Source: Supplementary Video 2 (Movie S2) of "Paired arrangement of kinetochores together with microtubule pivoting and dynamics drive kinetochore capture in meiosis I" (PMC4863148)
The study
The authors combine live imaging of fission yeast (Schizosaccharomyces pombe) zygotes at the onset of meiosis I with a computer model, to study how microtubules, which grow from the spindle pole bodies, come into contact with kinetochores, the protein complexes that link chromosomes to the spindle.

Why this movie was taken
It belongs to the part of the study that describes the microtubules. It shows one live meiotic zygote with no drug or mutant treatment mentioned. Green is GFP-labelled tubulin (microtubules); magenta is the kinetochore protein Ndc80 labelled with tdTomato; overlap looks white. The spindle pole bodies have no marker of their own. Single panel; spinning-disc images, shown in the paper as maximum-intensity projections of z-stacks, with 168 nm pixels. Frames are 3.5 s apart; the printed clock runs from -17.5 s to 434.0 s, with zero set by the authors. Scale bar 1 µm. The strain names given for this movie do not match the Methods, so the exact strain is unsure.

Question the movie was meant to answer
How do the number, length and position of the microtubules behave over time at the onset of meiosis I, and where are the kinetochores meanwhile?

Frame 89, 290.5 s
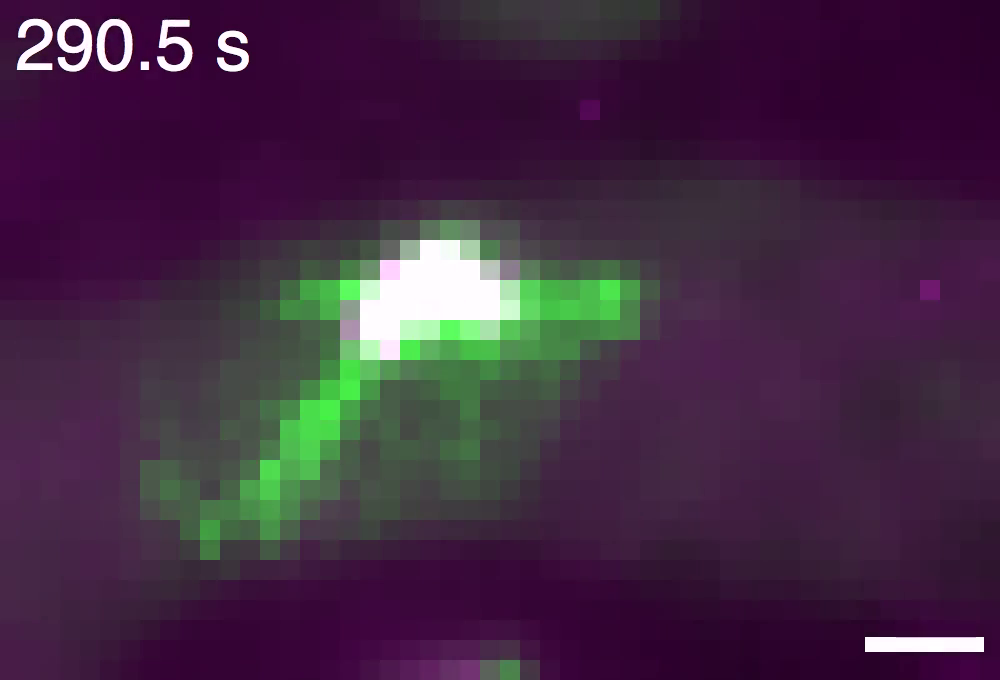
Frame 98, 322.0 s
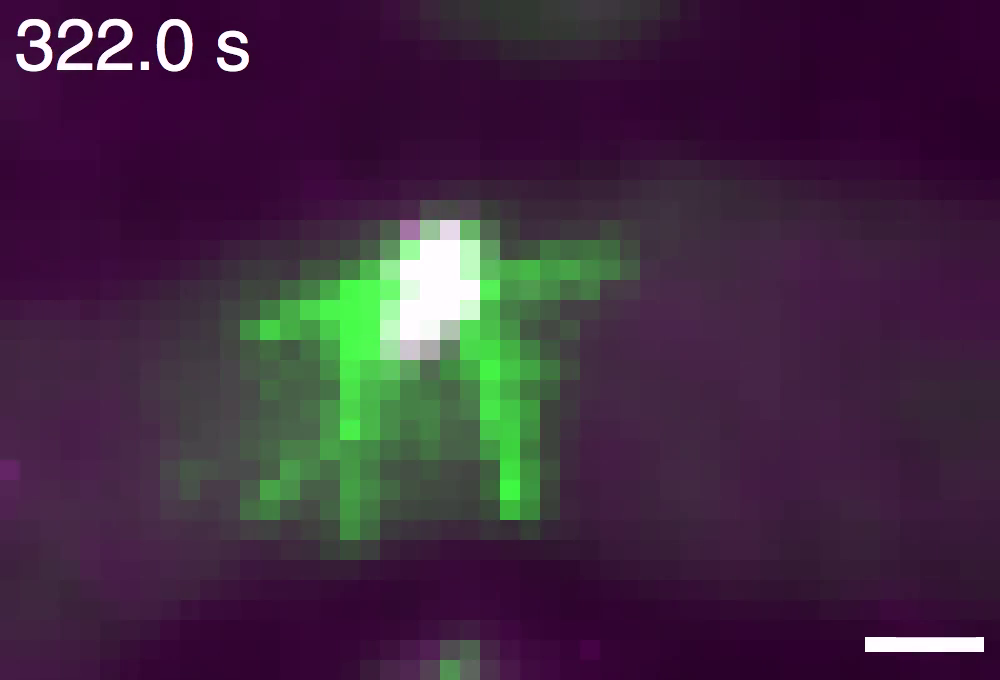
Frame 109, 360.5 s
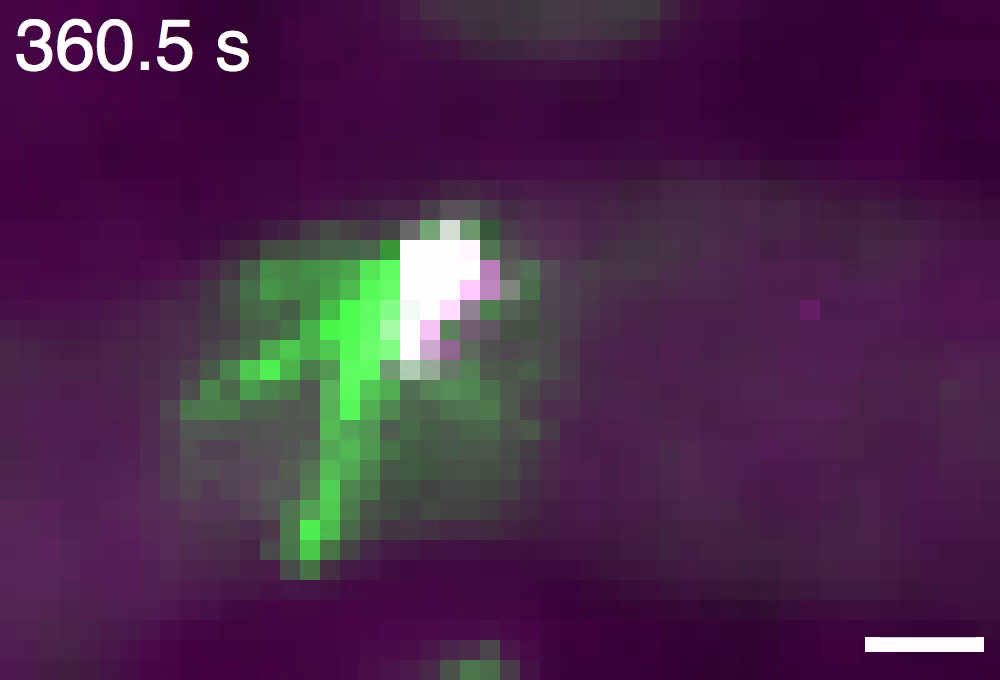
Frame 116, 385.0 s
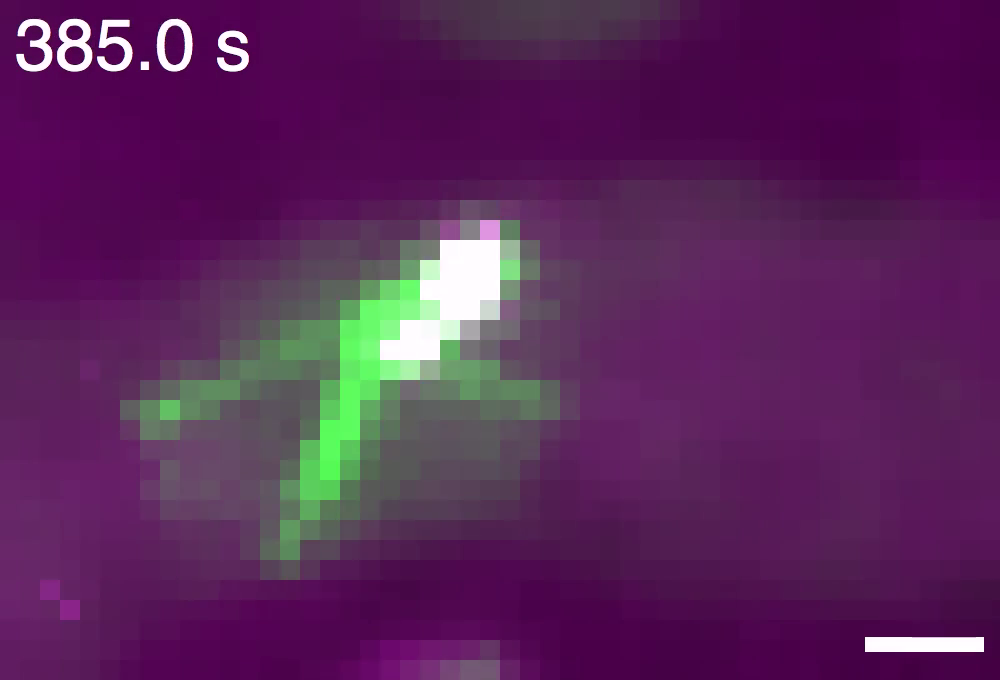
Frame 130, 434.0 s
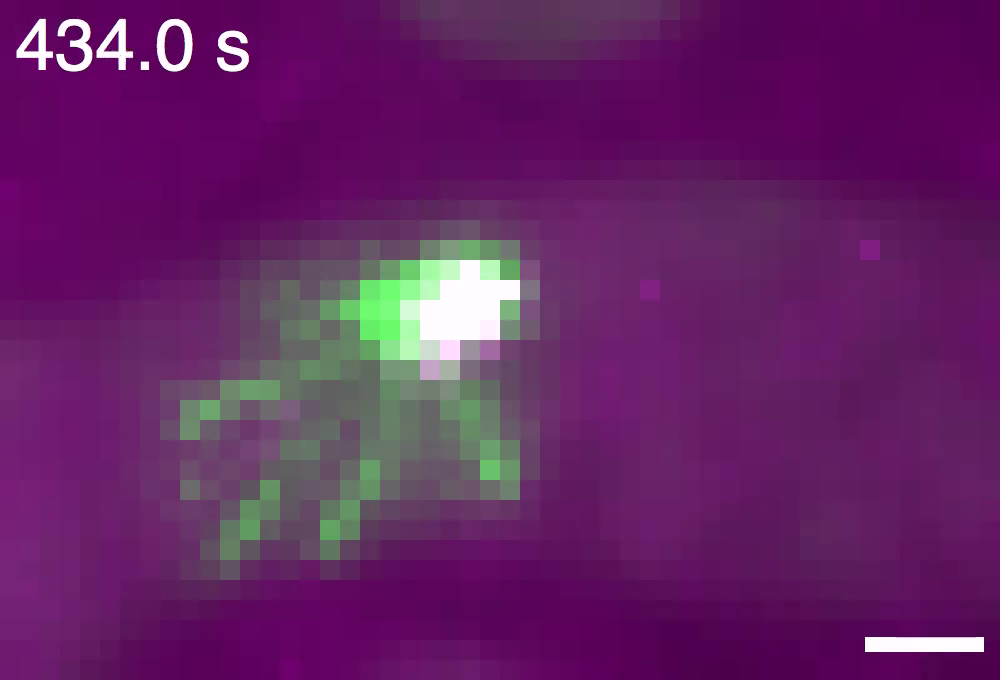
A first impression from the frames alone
A second tubulin convergence point persists about 0.7-1.0 µm from the main Ndc80 cluster. Seen: from about 315 s, the upper and steeper bundles meet in a dense tubulin patch beside the Ndc80 cluster, not at its centre. The patch is clear at 353.5, 367.5, 392 and 434 s and outlasts the Ndc80 split and rejoining. Notes 13 and 15 weakened the pole-separation idea mainly from Ndc80 geometry, but the tubulin offset remains. Inference: it could be a second spindle pole body, or a very short spindle seen obliquely, with kinetochores gathered mainly at one pole. It could also be a stub of bundled microtubules on one pole. Ndc80 saturation may hide a shared origin.

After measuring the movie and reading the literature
Microtubule focus briefly splits in two near kinetochores
Late in a movie of one yeast cell entering meiosis, the single point from which microtubules fan out becomes two for about 45 seconds, probably because the two spindle poles are moving apart in the ordinary way.

Not tested first: there is no resolved pole marker, no z information and no later elongation, so nothing here proves that the second focus is a spindle pole body. The claim of a second focus lasting to frame 130 came out only in part.

At the onset of meiosis I in fission yeast, microtubules fan out from two closely placed spindle pole bodies and bring kinetochores to them. The first reader saw, from about 315 s, the upper and steep bundles meeting beside the Ndc80 cluster. That offset is real in this one cell: the two left bundles cross clearly left of the Ndc80 centroid in 20 of 23 testable frames from 95 to 130, against 6 of 30 in frames 58-94. The median distance is 0.4-0.7 µm, shorter than claimed.

Whether there are two foci is a stricter question. In frames 95-107, all 7 frames where both pairs of strands could be fitted put the right crossing well to the right of the left one; 0 of 7 earlier frames do, though only one of these lies before frame 74. Frame-bootstrapped separation is 0.68-0.92 µm, and the control window 58-73 is compatible with zero. Equal treatment of the windows weakened my earlier fit comparison but kept its direction: 1.96 against 0.95 px untrimmed. Letting lines choose their focus recovers the two sides in frames 101-107 but not in 95-100. After frame 107, 6 of 7 fitted right strands point to the left focus, and a second focus cannot be shown. A dense tubulin patch alone is not diagnostic, since similar areas occur in control frames.

The best reading, about 65%, is that the poles have begun to separate into a very short spindle. Saturated tubulin joins the foci with Ndc80 along it, the last kinetochores have just arrived, and Movie S1 shows a bar becoming a clear spindle. A splaying stub, or both poles at the left point with kinetochores to one side, remain possible.

One point matters for any follow-up. The only listed strain that fits this movie's labels, KI011, also carries Sid4-GFP and Cut11-GFP. If it was used, the raw green stack contains a pole marker, and unsaturated data could settle the matter.

The paper knows of two pole bodies, plots SPB1 and SPB2 in Fig. 1F, and models one source because they stay close during most of capture. Pole separation in meiosis I has been imaged with Sid4 (PMC7295595). What remains is a modest caveat for the end of one example movie.

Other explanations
(a) A bundled microtubule stub from one pole that splays at its end: about 18%. For: in 108-130 one left focus explains most strands. Test: patch area does not follow the steep bundle's row count (Spearman 0.12, p 0.45), but that length hardly varies (8-11 rows), so the test is weak. Against: in 95-107 right strands have their own crossing (7 of 7). (b) Both SPBs near the left point, with kinetochores gathered to its right: about 12%. For: 6 of 7 fitted right strands after frame 107 point left. Against: 0 of 12 in 95-107 do. (c) Projection, saturation or line-choice effects: about 5%. For: assignments are unstable in 95-100. Against: same method gives no split in 58-94 (0 of 7 four-strand frames, only 1 of them before frame 74). Magenta rescaling could bias the Ndc80 reference but not the separation of two green crossings.

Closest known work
Nearest: PMC7295595 (opened by keyword), S. pombe meiosis I spindles with tubulin and Sid4-GFP, Cut7-driven SPB separation at spindle assembly. Same process, with the pole marker missing here; differs in 5-min frames and no tracing of free microtubules to two foci in the passages read. PMC4863148 (source, opened): two SPBs acknowledged, single-source model. PMC9701203 (opened by keyword): radial array pulls kinetochores to SPBs at meiosis I onset; no split described in the passages read. PMC8061696 (opened by keyword): SPB and centromere tracking at metaphase I, later stage. Kakui 2013 not opened. Left as new: only that in this one cell the single focus resolves into two for 13 frames near the end of capture.

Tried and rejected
Ridge detection picked up cell edges. Saturated-area centroids mix arms with the core. Pivot point of single bundles over time was ill-conditioned. Automatic lower-right strand in 108-130 was too noisy. Untrimmed left-bundle fit in 108-122 was driven off by near-parallel lines. Right-strand point in 66-73 alone was ill-conditioned. Patch area and stub-length test were not specific. S1/S3 blob shapes descriptive only.

